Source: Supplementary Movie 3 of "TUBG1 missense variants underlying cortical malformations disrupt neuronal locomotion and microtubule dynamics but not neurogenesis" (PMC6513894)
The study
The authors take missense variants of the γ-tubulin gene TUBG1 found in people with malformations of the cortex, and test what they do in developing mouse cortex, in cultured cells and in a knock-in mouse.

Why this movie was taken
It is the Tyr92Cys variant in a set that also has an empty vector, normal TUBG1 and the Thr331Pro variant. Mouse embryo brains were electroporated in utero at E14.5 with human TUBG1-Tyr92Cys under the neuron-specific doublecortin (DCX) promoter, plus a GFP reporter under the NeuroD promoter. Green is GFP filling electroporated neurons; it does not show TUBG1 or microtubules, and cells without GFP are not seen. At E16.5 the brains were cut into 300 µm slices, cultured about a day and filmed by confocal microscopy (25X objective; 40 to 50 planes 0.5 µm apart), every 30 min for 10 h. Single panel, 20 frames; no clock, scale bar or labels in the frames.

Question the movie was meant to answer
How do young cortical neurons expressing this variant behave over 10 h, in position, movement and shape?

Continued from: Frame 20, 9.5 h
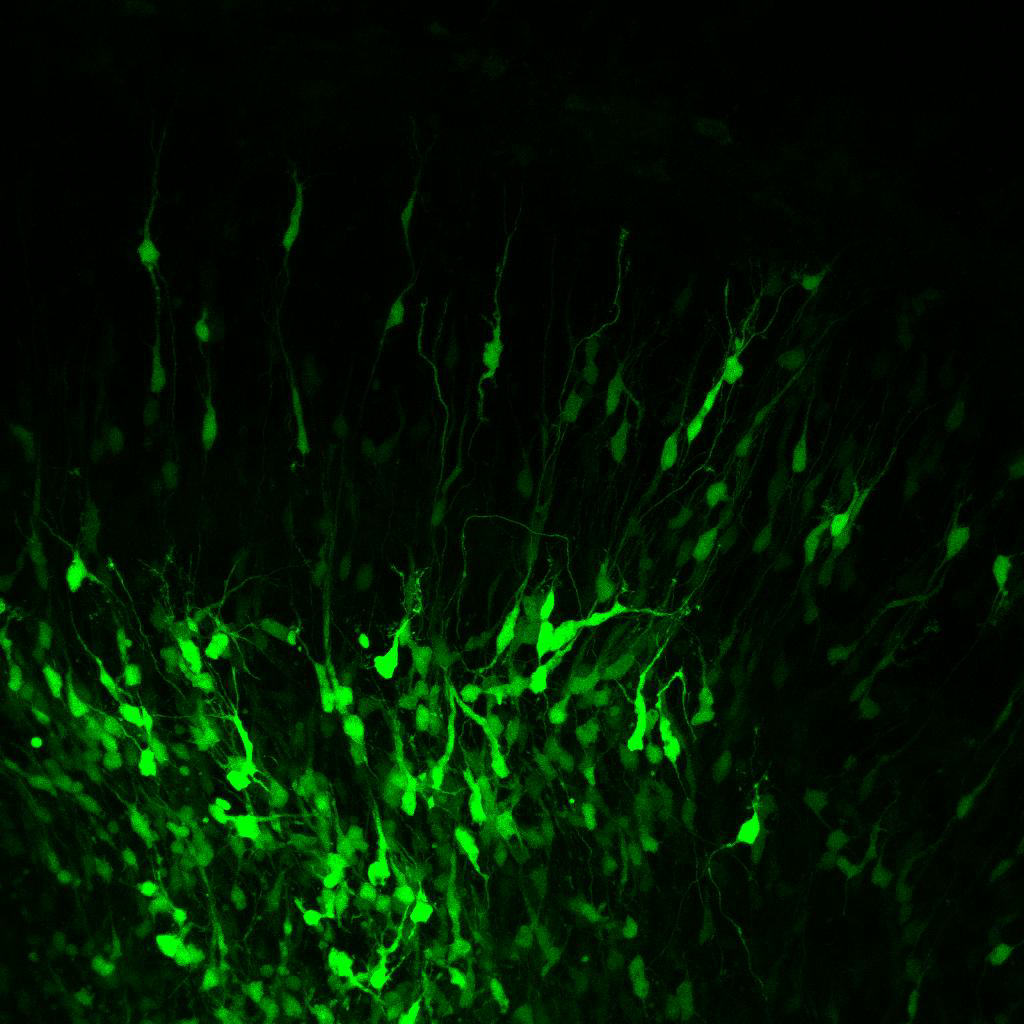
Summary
Newborn projection neurons normally become bipolar, extend a leading process toward the pia and pull the nucleus after it in jumps, using microtubules, motors and actomyosin. Here, most GFP-filled plate neurons given TUBG1-Tyr92Cys remained polarised and remodelled their processes, but few moved their nuclei. From 0 to 1 h the whole field shifted slightly deeper, probably through tissue drift. One deep neuron grew a long sideways process by 2.5 h, withdrew nearly all of it by 7.0 h as a new pia-directed trunk thickened, then branched that trunk. A thin axon-like process that had faded regrew by 4.0 h, turned toward the ventricle by 5.5 h and remained extended at 9.5 h. At least three plate neurons advanced: one by about a soma length between 2.5 and 4.0 h; a dimmer one by nearly a soma length in all, fastest between 4.5 and 5.5 h; and a strongly filled one by more than a soma length, mostly between 5.5 and 8.0 h. Most plate and outer-border neurons held position. Process growth and nuclear movement were thus poorly matched, possibly through weak mechanical coupling, although GFP cannot show the microtubules.

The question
Over 10 h, most trackable neurons expressing this variant stay near their starting positions while extending, branching and retracting processes. Plate neurons generally keep a bipolar, pia-directed shape, though a few round up or sprout; deep neurons change shape and process direction without obvious net travel. Migration is infrequent rather than abolished. Comparing 1.0 with 9.5 h shows the held positions best, since it avoids most early drift; 4.0, 5.5, 7.0 and 9.5 h show the movers; 2.5, 7.0 and 9.5 h show process switching. In the companion empty-vector movie, many plate somata advance by about one to two soma lengths over the same time, and the normal-TUBG1 slice also rearranges more, though its signal is uneven. The contrast supports impaired movement with Tyr92Cys, but these are single slices that differ in region and labelling, and crowded deep cells cannot be followed reliably.

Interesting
First, a spindle-shaped swelling travels more than a soma length pia-ward between 5.5 and 8.5 h ahead of one stationary plate soma. If it belongs to that cell, cytoplasm, and perhaps the centrosome that normally enters such swellings before the nucleus (PMC4920171), has moved on without the nucleus; if it is a second, dimmer neuron, it is another mover. Its travel is clear, its identity is not. Label centrosome, nucleus and microtubules together, against normal TUBG1.

Second, the deep neuron's old pia-directed trunk thins as its sideways process thickens, and a new trunk thickens as the sideways process withdraws, between 1.5 and 7.0 h, suggesting competition for cytoplasm or microtubules. I am fairly sure of the sequence in this one cell, not of the cause. Image EB3 comets and photoablate one process.

Third, the axon-like process regrows along nearly the course it had before fading, then keeps its sharp bend from 5.5 to 9.5 h while many processes nearby remodel, perhaps because it met a guidance boundary or adhesive contact. Its persistence is clear, but its parent cell and identity are uncertain. Sparse labelling, an axon-initial-segment marker and staining for radial glia and subplate would test this.

